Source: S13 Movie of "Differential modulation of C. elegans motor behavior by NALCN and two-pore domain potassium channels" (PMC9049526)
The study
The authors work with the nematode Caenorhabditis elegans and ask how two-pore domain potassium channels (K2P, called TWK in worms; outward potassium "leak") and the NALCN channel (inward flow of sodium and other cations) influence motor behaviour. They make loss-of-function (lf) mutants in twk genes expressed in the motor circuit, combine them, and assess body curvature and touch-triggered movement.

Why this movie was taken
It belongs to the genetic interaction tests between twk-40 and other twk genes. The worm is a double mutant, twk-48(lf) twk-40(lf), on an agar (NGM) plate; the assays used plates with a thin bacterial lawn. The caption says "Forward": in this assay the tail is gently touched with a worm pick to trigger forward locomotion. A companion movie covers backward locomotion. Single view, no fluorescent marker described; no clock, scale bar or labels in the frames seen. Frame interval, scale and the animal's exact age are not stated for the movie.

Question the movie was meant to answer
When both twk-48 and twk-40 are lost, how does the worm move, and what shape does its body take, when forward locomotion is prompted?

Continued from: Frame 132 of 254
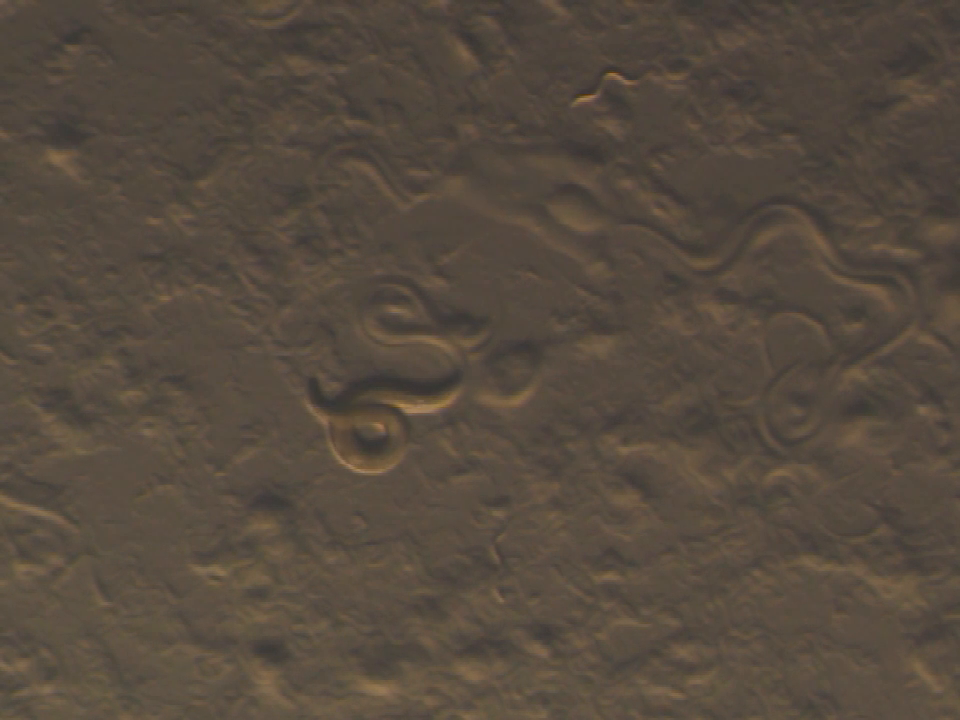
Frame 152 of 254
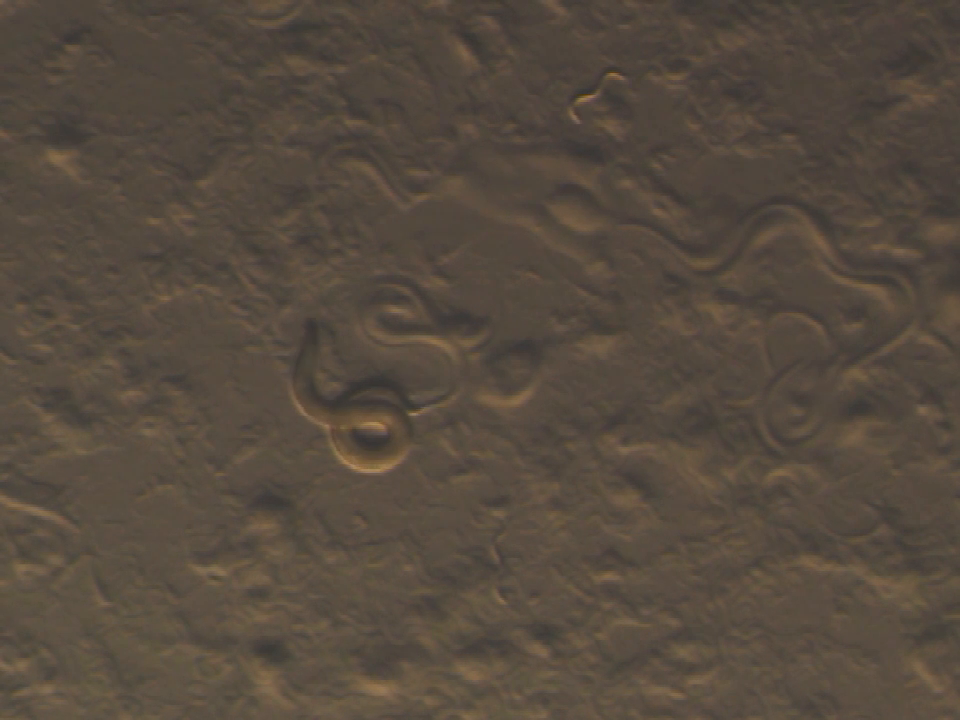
The forward wave now runs steadily, and for once most of the push from behind becomes progress at the head. The head extends away from the ring and curves smoothly to the side opposite the ring's turn. Meanwhile the tapered tail leaves the U and slides along to the ring, leaving the U as an empty groove. The ring stays in place as segments pass through it, so contraction is still handed backward, probably by B-type motor neurons.

Head and tail advance by roughly similar amounts, without the stall or marked bulging seen earlier. The switch of head muscle to the opposite side is therefore sustained, not a brief flick. So far this bend is broader than the previous hairpins, showing that the double mutant does not drive every bend to the same depth at once. It may still deepen, as earlier head bends did. Variable, often excessive drive fits better than muscle locked on one side, though open agar ahead of the head may also help.

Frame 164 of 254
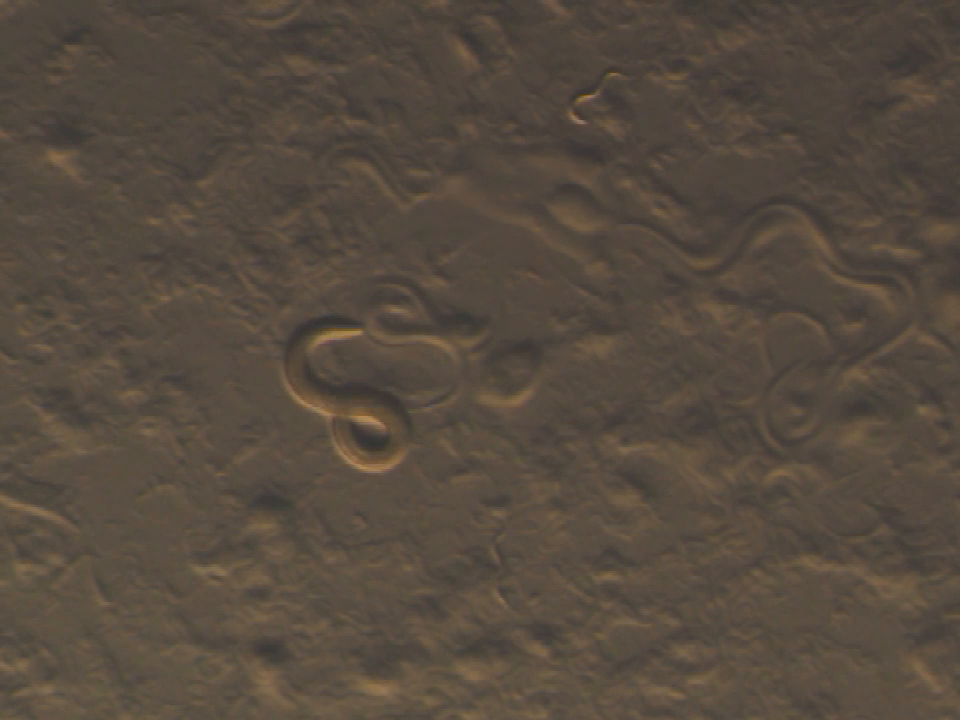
The forward wave runs on without a pause, and the head muscles keep contracting on the side they recently switched to. The head advances while its tip swings through about a quarter turn, so the broad bend becomes a U facing the worm's old track. As suspected, this bend did deepen, although it is still wider than the ring behind it.

The tail slides in step around the ring, leaving its last stretch of old groove empty, and its tip now lies at or under the crossing. The ring keeps its place while ever more posterior segments take up its bend, so muscle relaxation and contraction still reach the tail.

Two successive deep bends to opposite sides argue against a fixed one-sided bias. They fit exaggerated but alternating drive, probably from over-excitable motor neurons slow to hand over, although steering is also possible. The worm propels itself well, but its path turns back toward where it started.

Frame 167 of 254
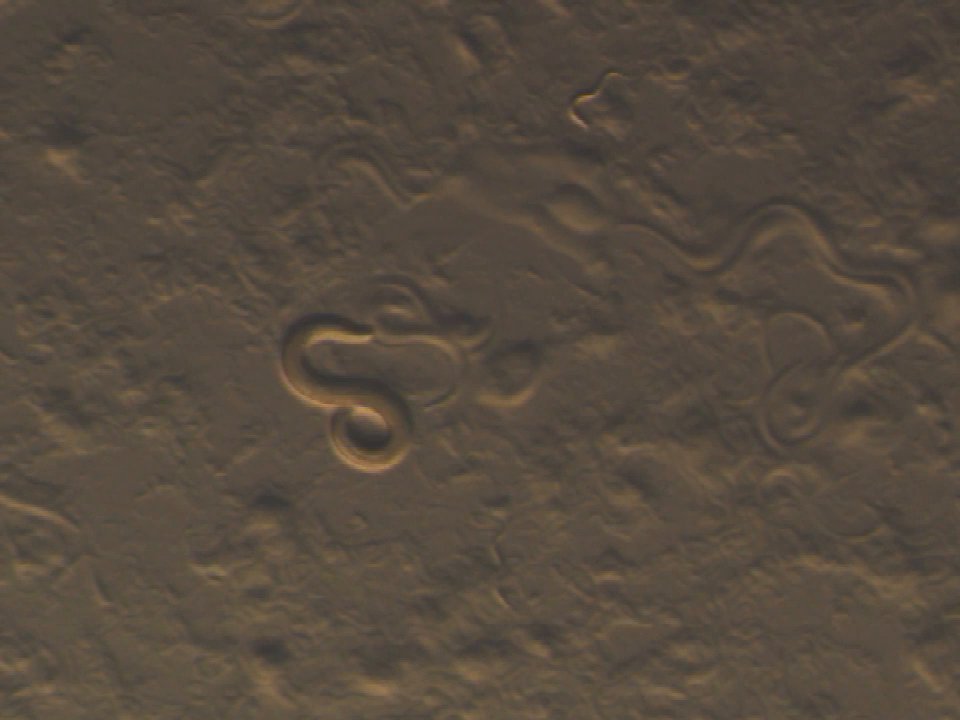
The forward drive now frees the tail from the self-crossing, and it does so quickly. The tail tip, previously at or under the crossing, comes out from beneath the body and lies against its flank. In the same step the arm of the body beside it straightens and shifts sideways and the opening of the ring widens, while the ring's outer curve keeps its place. This is a larger and more abrupt change than the steady sliding before it, so the coil is released partly by a sideways give of the body and not only by travel along its own path. Friction or tension where the body overlay its own tail may have been holding it back, though neither is measured.

The head advances a little and reaches the groove left by the worm's earlier track. The U behind it bulges only slightly. The head is not visibly bending more sharply, so head muscle drive to that side may be levelling off, though the groove could also be guiding it. No switch to the opposite side is visible yet, and the interval is too short to call it late.

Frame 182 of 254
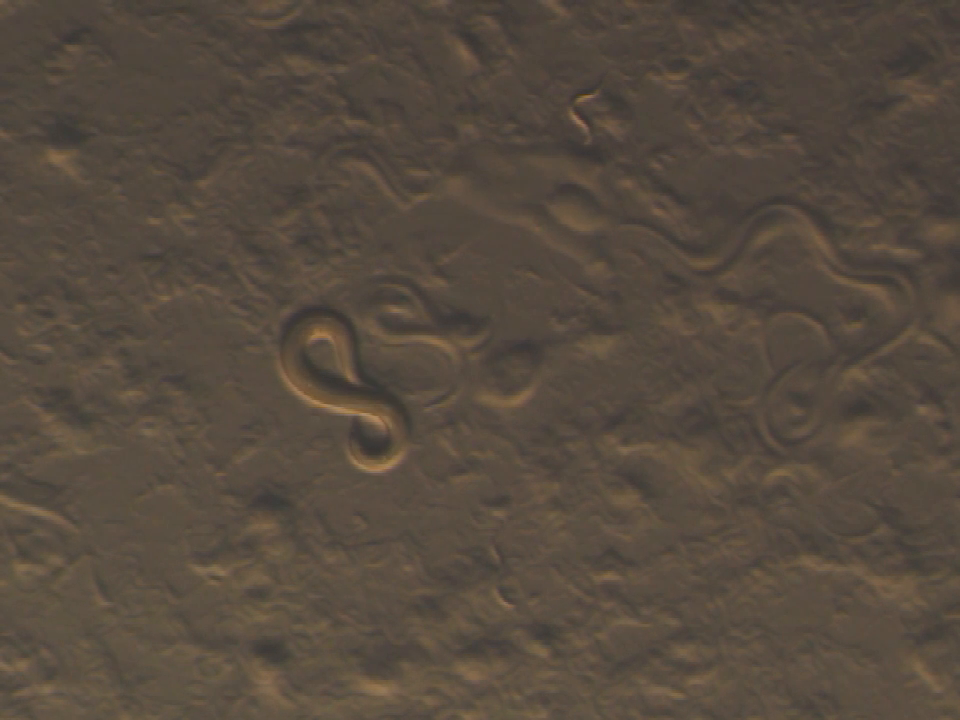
The head muscles keep contracting on the same side until the worm again bends into itself, this time on the side opposite the earlier ring. The head first leaves the old groove, then swings quickly inward to the mid-body. After contact it slides more slowly along the flank toward the posterior ring, closing the U into a teardrop and the whole body into a near figure-of-eight. My suggestion that head drive was levelling off now looks wrong: the groove was probably holding the head straight.

The tail is drawn in too, but its ring also narrows, so it is not simply retracing a fixed path. Posterior muscle therefore still holds a deep bend while the body advances. Two loops of opposite sense suggest excessive drive on both dorsal and ventral sides, probably from over-excitable motor neurons, instead of a one-sided bias. Contact triggers no visible reversal, so the forward state persists but mostly produces coiling.

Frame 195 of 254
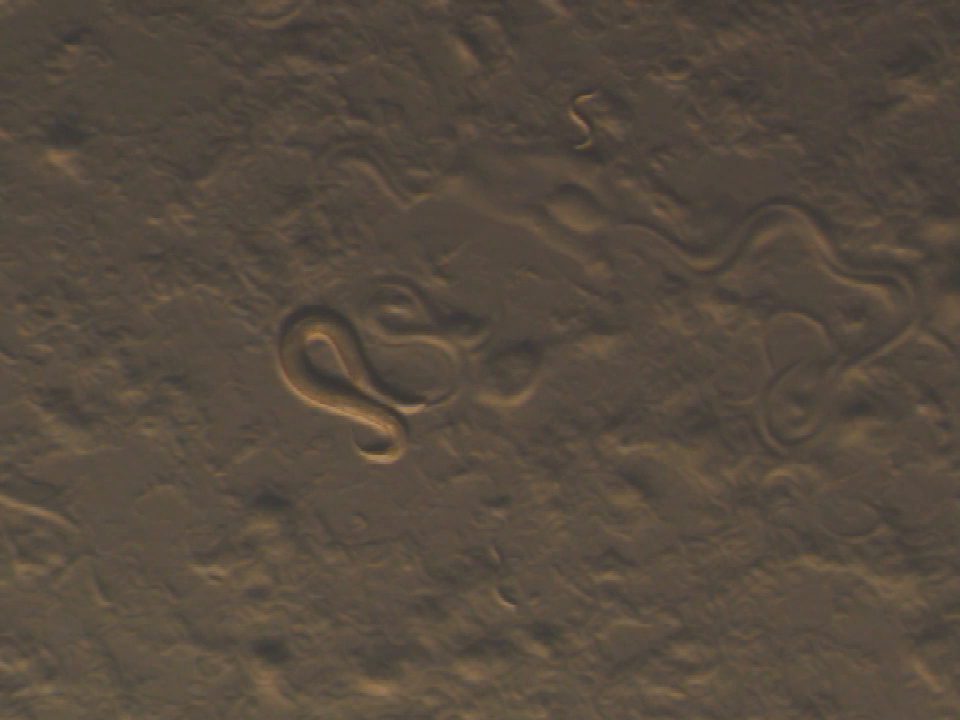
The forward wave slides the head along the worm's own flank and out past it, where the head muscles seem to begin contracting on the opposite side. The tapered tip emerges beside the mid-body midway through the interval, then extends and curves away from the flank, opposite to the turn that closed the teardrop. This would be the second late switch, again after the body has folded back on itself, as expected if over-excitable head motor neurons yield slowly to the opposing side. The tip also meets the edge of the worm's old groove, so flank and groove may be steering it passively.

The posterior ring opens into a short hook as the tail is drawn in, while the teardrop holds its place. The tail's bend also shifts slightly toward the mid-body, so posterior muscle is probably relaxing as well as following the path. Forward drive survives self-contact, and both ends again move together.

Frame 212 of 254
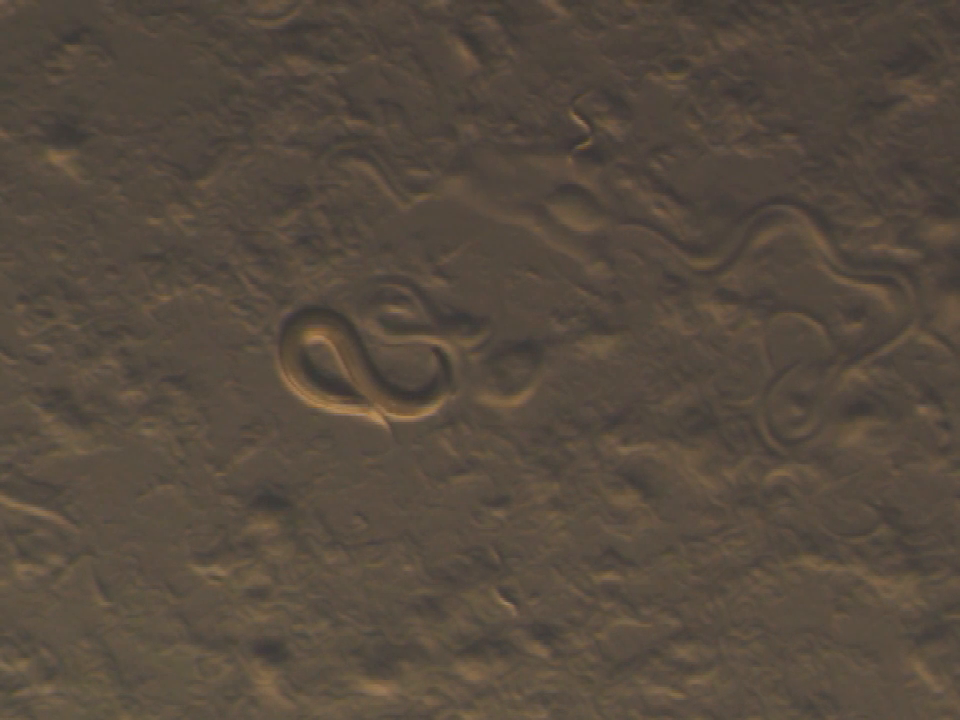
The forward wave runs steadily, and the switch of head muscle suggested in the last note is now sustained. The head advances without a stall and sweeps from pointing away from the flank to pointing back toward the old tracks, building a rounded bend opposite to the teardrop behind it. The double mutant has thus alternated sides again, late but completely. However, the head closely follows the curved groove left by its own earlier U, so the groove may be guiding this bend, and its depth is weaker evidence for excessive motor drive than the earlier bends made on open agar.

The tail is drawn in at the same time, and its hook unfolds until only the tapered tip projects beyond the crossing. The hook also shifts toward the body instead of staying fixed on the agar, so posterior muscle is probably relaxing while the tail is partly dragged. The teardrop keeps its place but widens somewhat, so part of the movement still reshapes the coil.

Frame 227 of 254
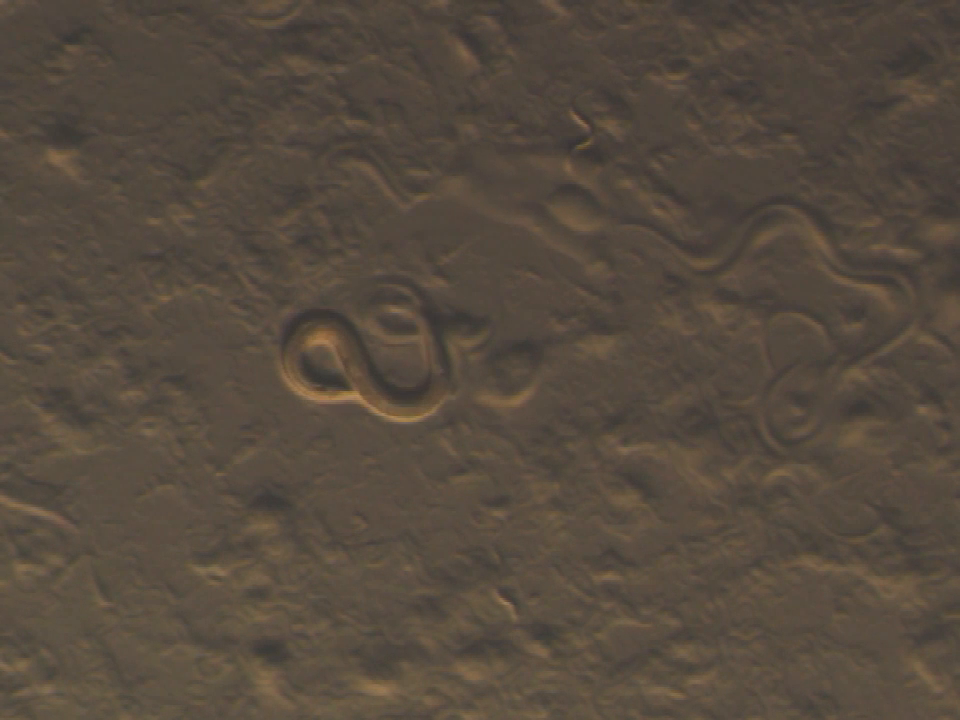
The forward wave has drawn the tail out of the self-crossing, so the worm changes from a crossed figure to an S with its tail tucked against the mid-body. The projecting tail tip disappears early in the interval, then the body moves more slowly. The teardrop's top stays in place as more posterior segments enter it, but its lower arm lifts and the opening shrinks and rounds. Posterior muscle is therefore probably still bending deeply while the tail is drawn in, not only following a fixed path.

The head advances up to the old tracks and, late in the interval, appears to cross the groove it had been following instead of turning with it. Groove guidance, suggested last time, therefore cannot explain this part of the path. The new bend stays an open U, so head drive to that side may be levelling off before another fold; a switch to the opposite side is not yet clear. Bend depth thus remains variable without both channels, while propagation continues.

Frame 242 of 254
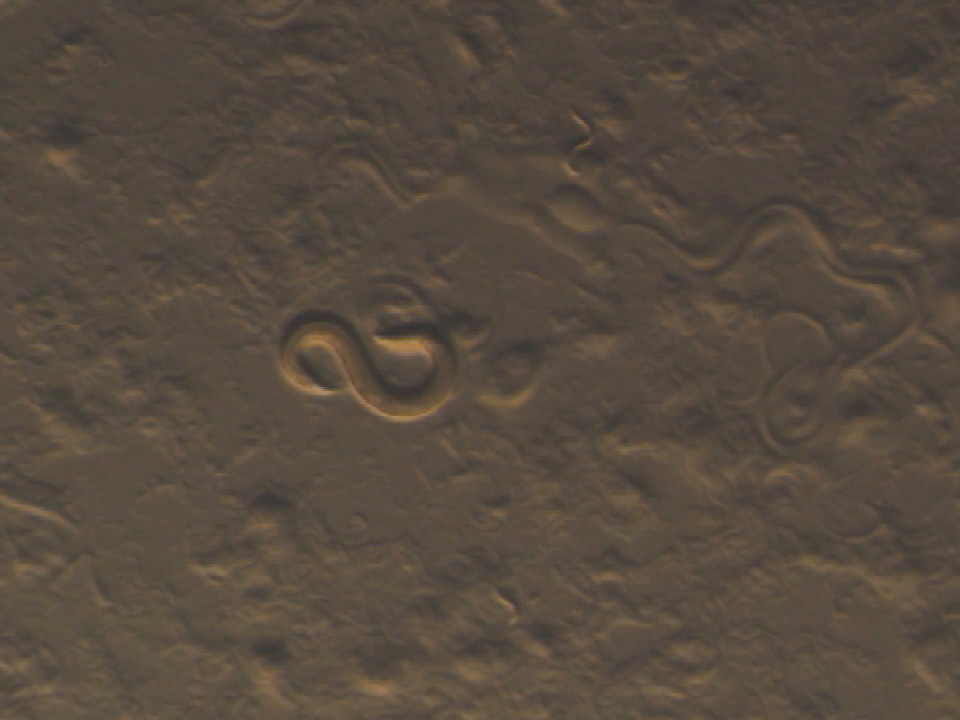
The forward wave continues, and the head muscles keep contracting on the same side, so the open U closes into a deep hook. After a small initial advance, the head turns inward and extends steadily back toward the mid-body, stopping just short of visible contact. My suggestion that drive to this side was levelling off now looks wrong. The head turns inside the old outer groove, leaving that arc empty, so following the groove does not easily explain the bend, although smaller old tracks nearby might still guide it.

The tail is drawn in at the same time: its tapered end slides back along the mid-body while the posterior bend keeps its place. Successive segments therefore still take up that bend. This is another doubled-back curve, opposite to the one behind it, and fits strong, slowly alternating motor drive, probably from over-excitable neurons. Propagation remains effective, but it again carries the head back toward its own body.

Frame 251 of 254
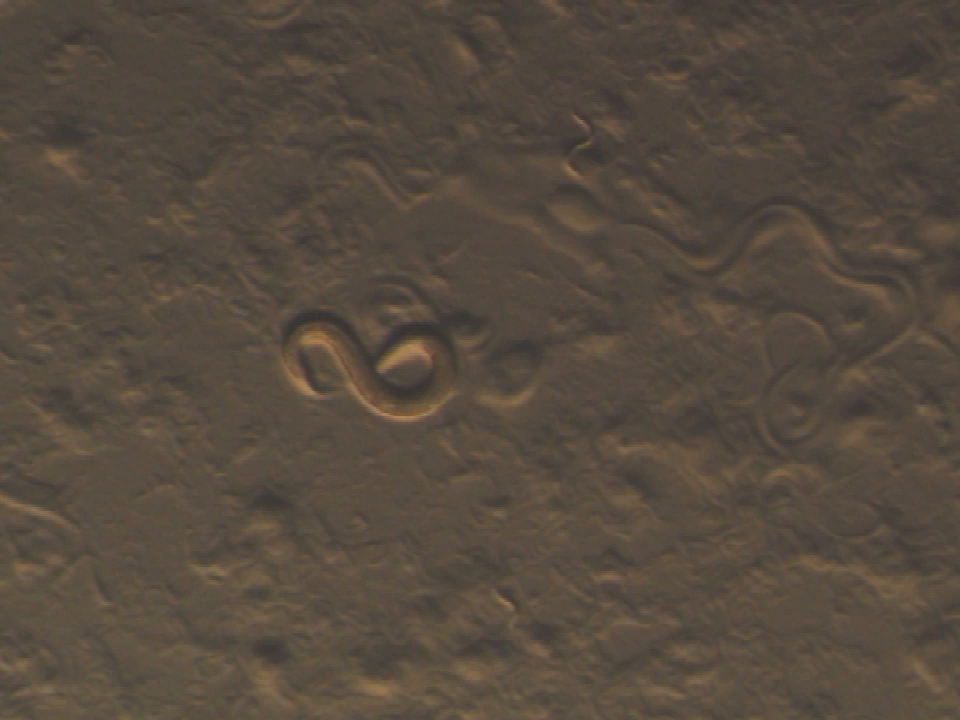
The head muscles keep contracting on the same side, so the hook closes into a ring and the worm folds onto itself for the third time. The head first reaches the mid-body, then its tip turns down along the inner flank, further into the ring. As in the first ring, contact does not visibly make the head reverse, although the flank may now be steering it.

The tail draws back along its curve and comes away from the mid-body, leaving a short empty groove, while the posterior bend keeps its place. Forward propagation therefore still reaches the tail.

Near the end of the movie, the double mutant can still generate, alternate and propagate bends, but they are so deep that forward drive repeatedly becomes coiling with little net travel. Over-excitable motor neurons, slow to yield to the opposing side after losing both potassium leaks, would explain this. Without neuronal recordings, single mutants or wild type here, neither that cause nor each channel's share can be established.

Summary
C. elegans crawls when motor neurons excite dorsal and ventral muscle alternately and pass each bend backward. TWK potassium leak normally restrains cell excitability, opposing NALCN's inward leak. This worm, lacking TWK-48 and TWK-40, is first seen coiled in a held image (frames 1-11), so its state before the response is unknown. By frame 12 it is moving forward; a dent beside its tail, fading by about frame 32, suggests that the pick had just pressed there. Successive segments take up each bend at nearly the same place on the agar, so the wave reaches the tail and undoes the first coil (frame 36). The body stalls while the head draws back slightly and switches sides (frames 36-59), then resumes. The head curls into a ring (frame 109), emerges bending the other way (132-152), the tail slips free of the crossing (167), and the worm folds onto its body again (182), switches again (195-212), and closes a third loop (251). Propagation and alternation therefore survive, but deep, slowly switching bends turn travel into coiling. Over-excitable motor neurons, or interneurons driving them, would explain this, though their activity is not measured and grooves and flank contact may steer the head.

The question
The double mutant moves forward, with the wave reaching the tail, but it repeatedly coils, and its head ends less than a quarter of a body length from where it was at frame 12. Its body takes deep bends of opposite sense: self-crossing loops, tight S shapes and a near figure-of-eight (frames 1, 36, 109, 182, 251). It stalls once (36-59), otherwise advances with variable head progress, and shows no whole-body reversal. In companion clips of one animal each, the wild type covers about a body length with shallow bends, twk-40(lf) keeps deep but open bends while still travelling, and twk-48(lf) turns back sharply once and then crawls on. This double mutant coils more than any of them. The response to touch is only partly answered, because contact and the onset of movement are not recorded and timing is not given. Single animals cannot establish how twk-48 and twk-40 interact; that needs counted animals of all four genotypes.

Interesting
1. The head draws back and bends to the other side while the body stays nearly still (frames 36-59). Head motor circuits may run partly independently of the cord when forward drive falters. Moderately sure of the event, unsure of the cause. Test: calcium imaging of head and B-type motor neurons together.

2. Two later head switches come only after the head has folded onto the body (frames 85-132, 182-212), although the first (36-59) needed no contact, and contact never triggers a visible reversal. Delayed alternation, guidance by the flank, or forward drive outweighing nose touch could each contribute. Worms are also known to suppress touch-evoked reversals while turning (PMC10617738), which may apply to these deep bends. Moderately sure of the pattern. Test: measure switching on groove-free agar, and nose-touch responses in and out of a turn; restore TWK channels in head motor neurons alone.

3. Much smaller worms nearby, probably larvae, move without coiling, and old grooves nearby include both shallower waves and tight loops. If the larvae share the genotype, the defect may grow with age; if this worm made the grooves, its bend depth may vary with state. Low confidence, as both origins are unknown. Test: measure curvature in staged mutants, before and after touch.

